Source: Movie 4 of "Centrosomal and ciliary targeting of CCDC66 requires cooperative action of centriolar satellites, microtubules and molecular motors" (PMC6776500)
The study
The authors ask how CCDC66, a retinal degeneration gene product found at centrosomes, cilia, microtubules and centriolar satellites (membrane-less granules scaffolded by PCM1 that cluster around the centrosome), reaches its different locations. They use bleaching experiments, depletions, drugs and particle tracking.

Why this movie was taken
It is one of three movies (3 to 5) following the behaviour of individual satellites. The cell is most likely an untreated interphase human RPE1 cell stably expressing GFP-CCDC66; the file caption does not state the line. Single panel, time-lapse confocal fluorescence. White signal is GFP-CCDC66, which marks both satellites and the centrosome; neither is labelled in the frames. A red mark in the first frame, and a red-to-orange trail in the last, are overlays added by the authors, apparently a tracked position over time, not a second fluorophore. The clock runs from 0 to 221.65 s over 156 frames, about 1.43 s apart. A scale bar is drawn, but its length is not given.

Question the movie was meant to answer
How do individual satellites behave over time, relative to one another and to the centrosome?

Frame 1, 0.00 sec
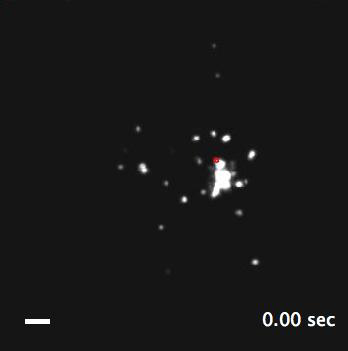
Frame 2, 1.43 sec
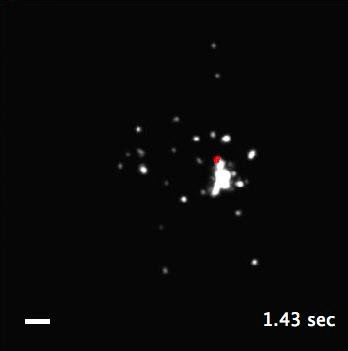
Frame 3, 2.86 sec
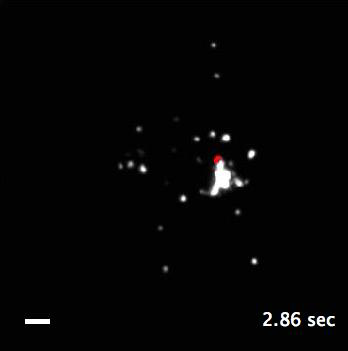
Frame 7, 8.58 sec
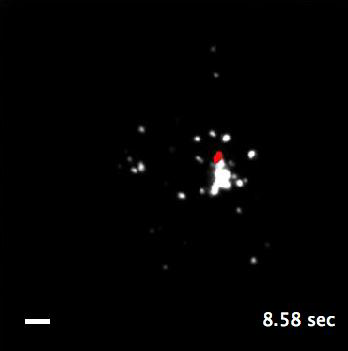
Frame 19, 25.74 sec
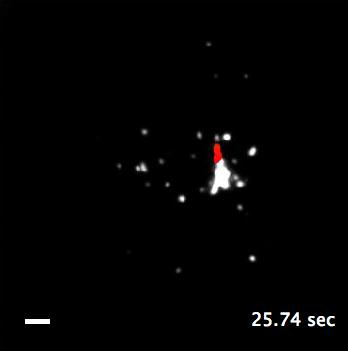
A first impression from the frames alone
One satellite may approach the centrosome by a staircase: two sideways hops, then two inward steps, with rests of tens of seconds. The notes describe these moves separately, but the positions chain together. A granule hops sideways at about 46-47 s and rests near its new site. A faint streak at 88.66 s then leads from that site to the next. It rests again below the mass, runs inward at 116-120 s, parks for over a minute, steps inward at about 187-190 s, and reappears at nearly the same place after a gap. Read roughly from the sheets, its distance from the middle of the mass falls from a little over 4 scale bars to about 1.5. If this is one granule, inward travel would be a search with track switches, with sideways moves setting up the radial ones. This is inference: the granule dims or is lost several times, so the links, especially before 47 s and across 194-199 s, are uncertain. That satellites use microtubules and dynein is known from other work and is not visible here.

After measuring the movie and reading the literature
One granule nears the centrosome in stop-start hops
In one cell, one protein granule can be followed with good but not complete certainty for almost four minutes as it rests, jumps sideways, backtracks and then jumps inward towards the centrosome, a detailed example of stop-and-go movement already known for such granules.

Centriolar satellites are protein granules that gather round the centrosome. The first reader proposed that several moves below the central mass belong to one granule coming in by stages. In this one chain, in one cell, the pixels support the linking, but they do not support the search story attached to it.

The decisive tests of that story, labelled microtubules and photoconverted granules, cannot be run on this movie. Two measurements also fell short: the automatic linker broke the chain at its largest hops, and a hop detector recovered one of the main moves and missed two.

The movie has a hidden display property. Each frame retains about 0.3 of the one before, seen in the fading initial background and in a sharp lower limit of spot ratios. A granule that jumps leaves a dim copy behind, which explains the 88.66 s streak and the apparent pairs. With this removed, one can ask whether two granules ever occupy consecutive stations. At the rest-to-rest moves they do not: old sites are empty afterwards and new sites empty before. Unrelated lasting spots would match by chance about 1-4% of the time per link, assuming uniform density. Against this, frames 13-18 are nearly blank, frame 84 is blank just when the largest inward jump happens, and the spot is dimmer at the next station. I put one granule, from frame 19 on, at about 85%.

With the 1.5 um bar, distance to the mass falls from about 6.4 to 2.7 um. The granule moves 1.6 um mostly sideways, rests 37 s, wanders with one leg 0.6 um outward, rests 19 s, runs about 2.1 um straight inward, rests 69 s, and steps diagonally. Of 8 legs measured, 7 are inward and 1 outward. Drift is far too small to explain this.

The source paper already describes satellites alternating directed runs with pauses, towards or away from the centrosome, on microtubules and lost in nocodazole. Its figure from this cell follows another satellite. Pausing and switching at microtubule crossings is known for endolysosomes. What remains new is one granule's detailed history.

The claim that sideways moves set up radial runs rests on a single hand-picked sequence. Excluding this granule, the detector found three hop pairs here, two inward and one outward, and two isolated candidates in Movie 3; the full chain was not seen elsewhere, and Movies 2 and 6 are too short to show it. Tracks, motors and crossings are untested. The most useful by-product is a caution that the display creates false pairs and streaks.

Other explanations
1) Several granules blinking in and out of focus, linked by eye (about 15% that at least one major link after frame 19 is wrong). For: 22 lasting sites lost and 25 gained in the movie; D is dimmer; frame 84 is blank, with only 5 grey levels at the new site against 0 before. Against: timing coincidence and exclusivity.

2) Streak and doubles as two real granules (under 3%). Against: fixed ghost ratio.

3) Drift (under 2%). The mass moves about 6 px in x and in y; two bright granules change 0.2-0.3 um relative to it, against a 3.7 um approach.

4) Diffusion alone (about 5%). Against: resting position SDs of about 0.5-2.3 px at B, C and D, versus jumps of 16-36 px within 1-3 frames.

5) Inward outcome is chance in a bidirectional walk (about 50%, not excluded). One chain, chosen by eye, with 1 of 8 legs outward; legs are not independent.

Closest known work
Nearest opened: PMC6776500 (source). Same: satellites in the same cell line alternate runs towards and away from the centrosome with pauses, on microtubules. Left as new: only the step-by-step history of this one granule.

PMC5219025 (opened, passages; review): satellites move along microtubules, mostly towards the centrosome, partly by dynein; precise manner of movement called unknown. It cites Kubo et al. 1999, which I did not open. Differs: no single multi-hop history in the passages read.

PMC5482975 (opened, passages): endolysosomes pass, pause, switch or reverse at microtubule intersections, citing Balint 2013 (not opened). Same kind of pause-and-switch; differs in cargo and in having labelled tracks.

PMC12937800 (not opened, search abstract): pause-and-run transport in general.

PMC3595297 (opened by keyword): only the reference list matched.

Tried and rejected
Two granules at once: rejected, the doubles are fixed-ratio ghosts. Drift: rejected.

Automatic linker, 12 px limit: gives B-to-C (frames 34-83) and D (85-132) as separate tracks; neither confirms nor refutes the larger hops.

Rest-hop-rest detector: 5 pairs in this movie, 3 inward and 2 outward. Two of the five belong to this granule (24-25, within A, 0.38 um outward; 82-85, 2.1 um inward), leaving 3 others, 2 inward and 1 outward. It missed A-to-B and B-to-C, so its sensitivity is partial. No general inward bias can be claimed.

Not run: local-density null for links; automatic tracking of Movies 2, 6, 7 (overlays and different timing; judged by eye); direction of the move preceding the other inward hop (frames 98-100).

